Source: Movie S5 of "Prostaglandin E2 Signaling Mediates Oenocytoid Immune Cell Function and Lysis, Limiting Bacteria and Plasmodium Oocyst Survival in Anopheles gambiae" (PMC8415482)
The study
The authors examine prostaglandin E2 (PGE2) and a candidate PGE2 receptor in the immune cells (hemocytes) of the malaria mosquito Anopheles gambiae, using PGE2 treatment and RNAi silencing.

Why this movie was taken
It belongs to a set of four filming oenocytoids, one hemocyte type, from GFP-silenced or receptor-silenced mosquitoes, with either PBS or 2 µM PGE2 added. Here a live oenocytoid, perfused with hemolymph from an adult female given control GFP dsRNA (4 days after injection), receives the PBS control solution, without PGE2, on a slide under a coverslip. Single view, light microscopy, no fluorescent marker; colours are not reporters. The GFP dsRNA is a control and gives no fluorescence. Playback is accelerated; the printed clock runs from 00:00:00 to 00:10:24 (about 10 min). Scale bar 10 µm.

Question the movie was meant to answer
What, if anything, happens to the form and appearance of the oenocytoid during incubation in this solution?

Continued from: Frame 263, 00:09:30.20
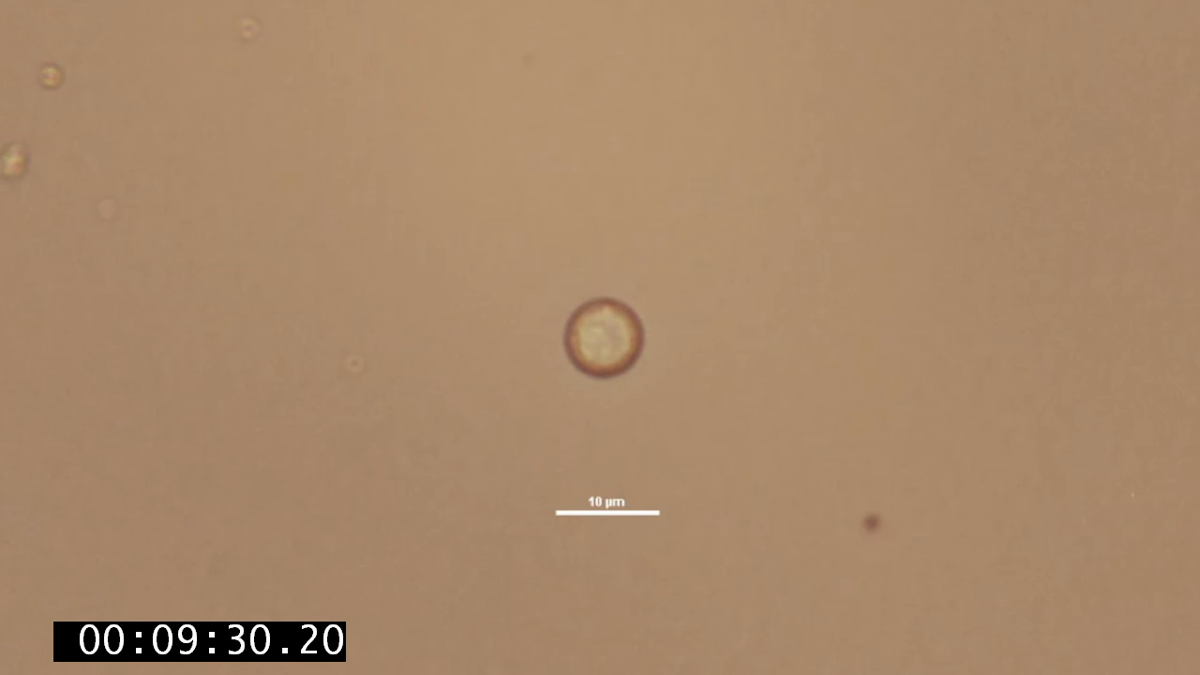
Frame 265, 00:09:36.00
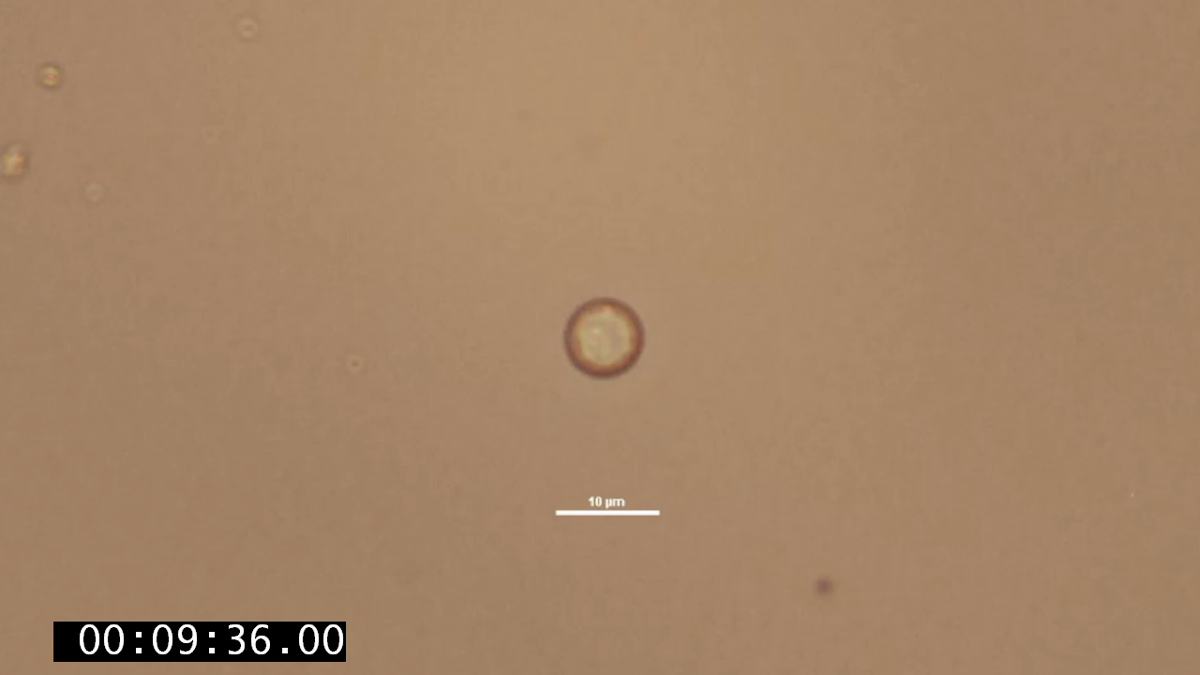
The oenocytoid remains intact and quiescent over these five seconds: it is still round, about 8 µm across and fixed in place, with an unbroken rim and no bleb, clearing or expelled material. The inclusion just inside the rim stays put, and a small bright spot deeper in the cytoplasm stands out a little more. With the volume and rim contrast unchanged, that spot is more likely an organelle crossing focus than a new structure or the start of lysis.

The dark particle travels about 8 µm, mostly sideways relative to the cell, and stays roughly 28 µm from its edge. A faint speck on the opposite side moves about 6 µm in a similar direction, coming within about 19 µm of the cell, and both slow in the second half. Matching changes in speed favour a shared current again over the local drift of my last note, although the pale ring moves about 2 µm another way, perhaps at a different depth. The settled oenocytoid neither follows this flow nor extends toward the speck.

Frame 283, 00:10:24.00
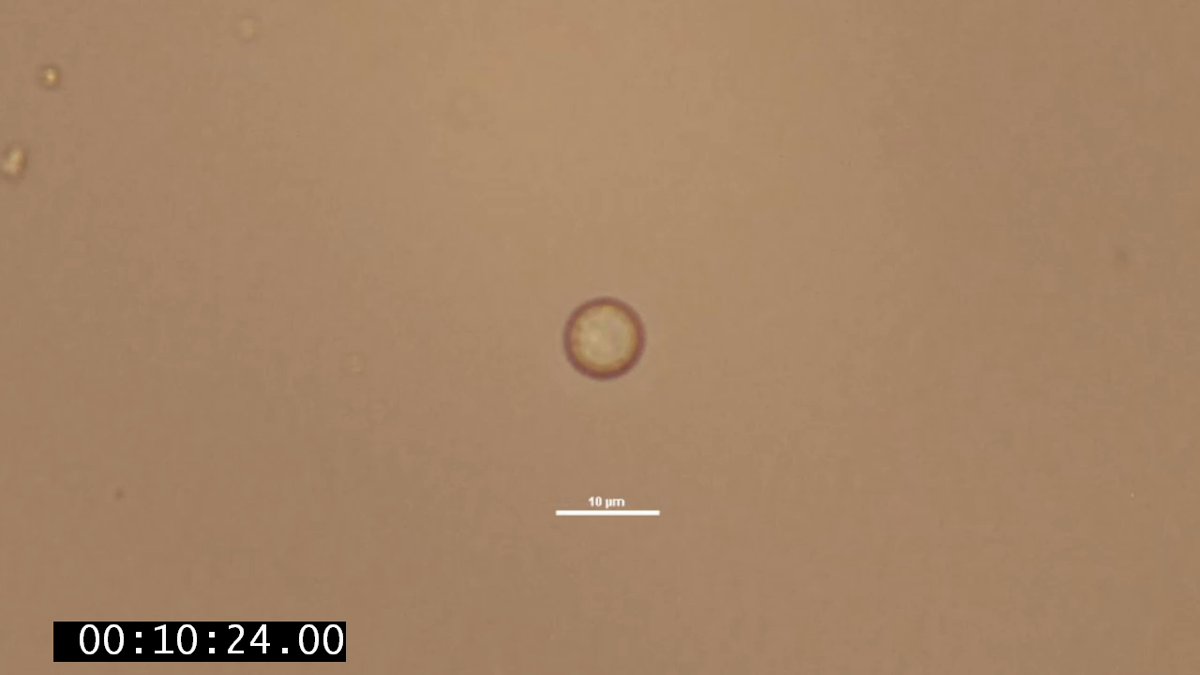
The oenocytoid reaches the end of the recording, at 10:24, intact in PBS: round, about 8 µm across and fixed in place, with an unbroken rim and no bleb or spreading. Its contents hardly turn any further. Near 10:16 its rim looks slightly paler, the bright spots inside become less distinct and fine mottling shows along one side. The stationary debris sharpens at the same moment, so a refocus explains this better than leakage or granule discharge.

A faint blur lies only about 2 µm from the flank of the cell near 9:49, then moves off to about 13 µm by 10:00 and 20 µm by 10:08. Its start cannot be traced, so release cannot be strictly excluded. At 9:49, however, a second speck that came from more than 10 µm away moves beside it at the same speed and in the same direction, and the rim shows no gap, so drift past the cell is much likelier.

Handling, confinement and PBS, with the receptor presumably expressed, were therefore not enough to lyse this oenocytoid within ten minutes. Being one unlabelled cell, it cannot exclude a small protein leak or show whether PGE2 would trigger lysis.

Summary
Oenocytoids are non-phagocytic hemocytes that make prophenoloxidases, precursors of the melanization enzymes. These lack a signal peptide and are thought to leave the cell by lysis (PMC4092376). In *Spodoptera exigua*, PGE2 acting through a receptor triggers this by loading the cell with ions so that water follows (PMC7912528), so swelling and loss of rim contrast are the signs to look for. Here the candidate receptor should still be expressed, but no PGE2 is added, so the movie shows how the cell behaves under handling, confinement and PBS alone.

The outline measures about 7.4 µm at 00:00 and just over 8 µm from about 00:20; a momentary reversal near 00:11 shows that this jump is focus. The oenocytoid then keeps its diameter, place and unbroken rim until 10:24, without blebs, spreading, clearing or demonstrable expelled material. Softer, paler or thicker rims near 06:08, 07:49, 08:48, 09:17 and 10:16 coincide with changes in the sharpness of stationary debris, so they do not indicate leakage. The one lasting change is inside: after about 04:20 the contents turn slowly, roughly 65 degrees by 09:30. Free particles pass by weak drift and Brownian motion, and the cell captures none.

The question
The oenocytoid shows no lasting change in form during about ten minutes in PBS. The frames at 04:21, 07:20, 09:12 and 10:24 show the same round cell, about 8 µm across, with a continuous dark rim. At comparable focus, its diameter differs by only about 1% between 00:30 and 08:00. The movie therefore answers clearly that this cell did not visibly rupture or swell. A slow protein leak would be invisible without a label.

In the companion movies, an oenocytoid from an unsilenced mosquito also stays round in PBS, while PGE2-treated cells, unsilenced or GFP-silenced, lose much of their outline. A receptor-silenced cell in PBS, however, swells and fades too, and a receptor-silenced cell with PGE2 also breaks down. Single cells therefore cannot establish what PGE2 or silencing does; that needs counts over replicates.

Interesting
1. From about 04:20 a bright inclusion just inside the rim and the surrounding mottling turn together in one sense, by roughly 65 degrees before 09:30, about half of it between 05:30 and 06:45. I am confident of the turning, but not whether the whole cell rolls on a small contact or its cytoplasm turns inside a still cortex. A bead or label on the surface, followed with an organelle dye, would separate these.

2. The oenocytoid turns its contents yet shifts only about 0.5 µm, in the same direction as the stationary debris. I estimate that an unattached sphere this size would wander several micrometres by Brownian motion in ten minutes, so it is probably held by light adhesion or the coverslip. Controlled flow, or imaging its contact with the glass, would test this.

3. Its diameter holds from about 00:20 onward, so it is either near water balance or regulating its volume. I am fairly sure of the stability, but not the mechanism. Volume imaging at fixed focus during osmotic steps, with and without inhibitors of ion transport, would separate these, and PGE2 could then be added.

